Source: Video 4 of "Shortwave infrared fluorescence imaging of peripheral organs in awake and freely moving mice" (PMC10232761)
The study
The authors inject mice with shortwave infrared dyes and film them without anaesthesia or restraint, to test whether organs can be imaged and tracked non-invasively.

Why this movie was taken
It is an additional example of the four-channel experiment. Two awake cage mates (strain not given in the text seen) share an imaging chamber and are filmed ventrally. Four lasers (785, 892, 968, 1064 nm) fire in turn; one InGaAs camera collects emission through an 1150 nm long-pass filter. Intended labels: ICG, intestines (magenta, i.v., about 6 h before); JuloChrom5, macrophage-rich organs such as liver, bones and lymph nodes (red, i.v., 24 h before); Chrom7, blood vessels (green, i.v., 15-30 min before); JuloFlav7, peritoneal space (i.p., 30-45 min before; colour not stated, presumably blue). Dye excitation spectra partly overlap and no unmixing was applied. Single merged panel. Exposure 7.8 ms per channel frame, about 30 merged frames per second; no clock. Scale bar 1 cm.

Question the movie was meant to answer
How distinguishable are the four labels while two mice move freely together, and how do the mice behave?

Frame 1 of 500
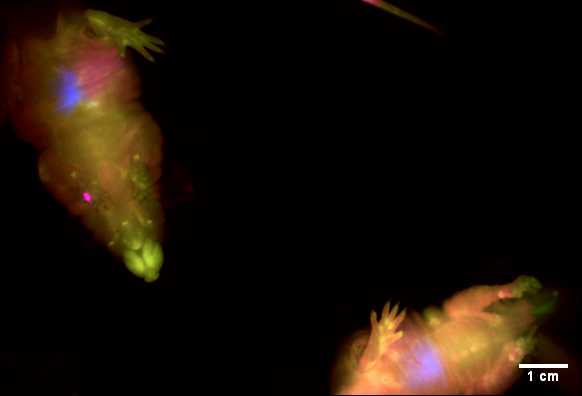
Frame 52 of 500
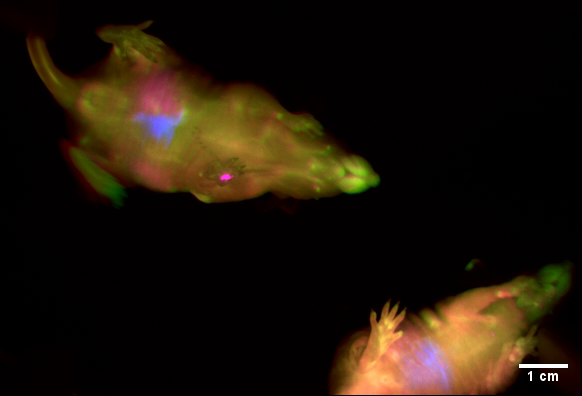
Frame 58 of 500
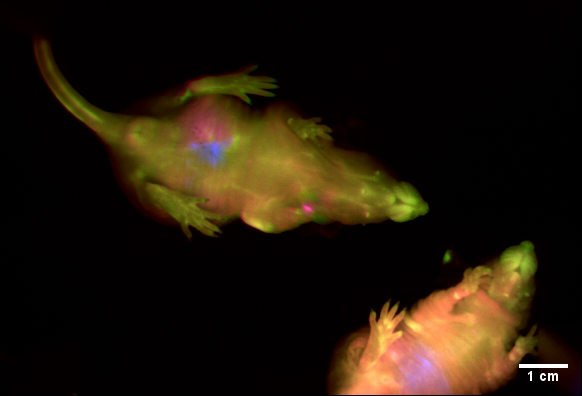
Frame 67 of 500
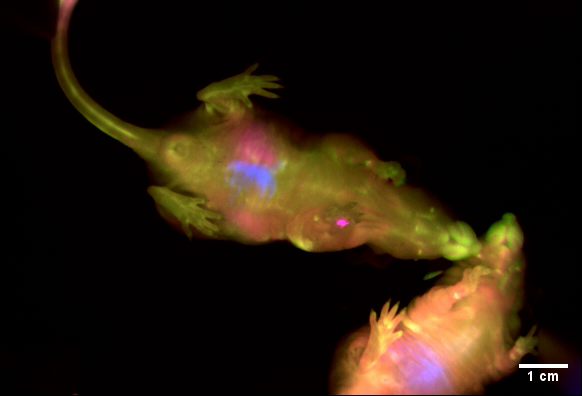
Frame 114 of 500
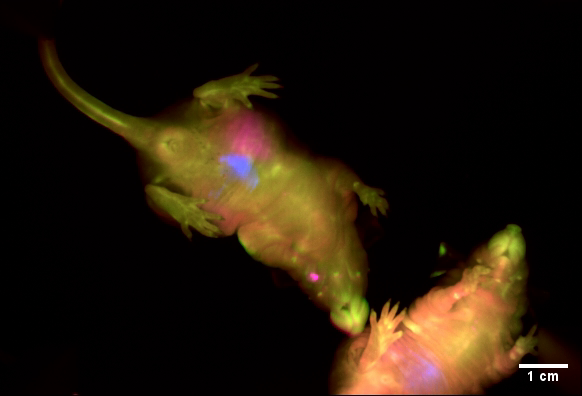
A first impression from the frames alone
The investigated mouse slows its abdominal rhythm while the investigator runs at a sniffing rate. Earlier frame-by-frame notes put the cage mate's abdominal pulsing at about 5.5 per second before the encounter. It then fell to about 3.4 and about 2.9 per second while the first mouse visited its face, hind foot and chest. Meanwhile the first mouse pulsed at about 6.2 per second. The cage mate kept its feet planted and neither fled nor attacked. In rats, work by Wesson (2013) linked a drop in the recipient's sniffing during facial investigation to social rank, so the drop here could be a social response. It could equally be the end of the cage mate's own sniffing bout, or quiet immobility. The opposed rates in two untethered mice are the most biologically interesting event here, but this is one encounter.

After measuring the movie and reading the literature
Visited mouse shifts from sniffing to resting breathing
In one encounter between two mice, the visited mouse's belly pulses, probably breaths, fell from about 5.5 to about 3 per second within one breath of being touched on the face; the pulse stayed slow to the end and the visitor later slowed too, which looks like ordinary calming, but the cause was not tested.

The tests that would decide the cause could not be run: there is one encounter, no known rank, no airflow, and the lone mouse of Video 1 gave no usable rate. What follows is a well-measured event with an untested trigger.

The event is real. The cage mate's belly pulsed at about 5.5 Hz before the encounter, in all three colour channels. The other mouse's snout reached its cheek at frames 66-69. Fast pulses continued to frame 71 and the next came at 80. All 9 intervals measured up to 71 were 6 frames or shorter; 21 of 22 between 71 and 300 were longer. The visitor meanwhile pulsed at 6.2 Hz, later about 4.8 Hz. The first reader's numbers hold, and the drop did not begin before arrival.

The meaning is open. An ordinary switch from sniffing to quiet breathing is the simplest account. The slow rhythm, close to 2.8 Hz, lasted to the last frame, long after the snout visits. Both mice ended near 2.75 Hz, the visitor after it stopped alongside. The cage mate had also turned and adjusted its head until about frame 72, then stayed planted. A brief speeding as the visitor climbed alongside fits poorly with simple suppression by contact.

Several results cut the other way. The cage mate's chest moved as little while it pulsed fast as while it pulsed slowly, so stillness is not the cause; its head, raised and out of focus early on, may matter. The slowing falls within one breath of face contact. The visitor slowed while touching its partner, so it is not a partner-free control. In Video 3 one mouse switched from 3.4 to 5.8 Hz and back, but its neighbour's head moved during the fast run, so that switch may be social too.

That the pulse is breathing is inferred from its rate and waveform. Background patches did not share its rate, although red drifted slowly in the first frames. Breath locking between the mice failed a shuffle test.

No breathing or sniffing measure was found in the parts of the source paper and supplement searched or read, nor in Figs. 1 and 2; Fig. S2 could not be opened. Slow passive breathing alternating with sniffing is published for rats in a social setting, and slow and fast modes for freely moving mice. The rat rank study remains an unread lead. Many approaches aligned to first contact, compared with self-made stops without a partner, would settle it.

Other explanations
1. Response to being investigated, including freezing or an appeasement-like drop: about 28%. For: fast pulses continued until the first cheek contact (66-69) and slowed from 71-80, so the drop did not start before arrival; trunk stillness did not change; rates were opposed for about 3 s. Against: no recovery after the snout visits; a brief speeding (intervals of 6 and 8 frames) at 170-184 as the visitor climbed alongside; the visitor slowed as well; n = 1, rank unknown.
2. End of the cage mate's own sniffing bout, coinciding by chance with contact: this is part of the leading explanation and cannot be told apart from rival 1 here.
3. Artefact (contact pushing the belly, saturation, sequential channels): about 7%. Against: the same rates appear in three separate channels; motion estimates also pulse; an empty background patch peaks at other rates and at 1-9% of the belly signal after frame 72. Less clean: in frames 1-34 the red background varies at 32% of the belly signal, as a slow drift rather than at 5.4 Hz. About 15% of red pixels in the belly region are saturated.

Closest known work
Nearest opened: PMC4235378 (passages). Rats in a social arena alternate passive breathing (<4 Hz) and active sniffing (>5 Hz); mice were recorded too. Same: the two modes in a social setting. Differs: no test of being investigated in the passages read. Left as new: only the timing of one switch next to one face contact, in a mouse, seen without a sensor.
- PMC11383384 (passages): freely moving mice show slow and fast breathing (bands 1-5 and 9-13 Hz), not linked to running speed, rising during investigation of cues. Same: bimodal rates; agrees that motion alone does not set the rate. Differs: single implanted mice, faster fast mode.
- PMC4877487 (passages): mouse breathing by state; waking immobility example at 4.4 Hz, faster than the 2.8 Hz here.
- PMC4976156 (passages): in rats, fast respiration couples to head movement.
- PMC8007577 (abstract only): slow deep breathing at rest.
- Wesson 2013 (rat, drop in the recipient's sniffing with rank): as reported by the first reader; not found in three searches, not opened. If correct, it already covers the social reading in rats.

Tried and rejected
- My earlier use of Video 3 as evidence that rates switch without any partner event: withdrawn. The neighbour's head motion rose from about 1.2 to a median of 3.7 over 281-290 during the fast run.
- Stillness as the cause: cage mate chest motion is the same before and after the drop.
- Lone-mouse control in Video 1: motion dominates, no steady peak.
- Breath-to-breath locking of the two mice side by side: shuffled-interval p = 0.08-0.16 for belly and chest over 305-495 and 0.46-0.56 over 245-495. Not supported.
- Whole-chest phase correlation gave a weak breath signal.
- Video 3 before frame 180 moves too much for a rate.

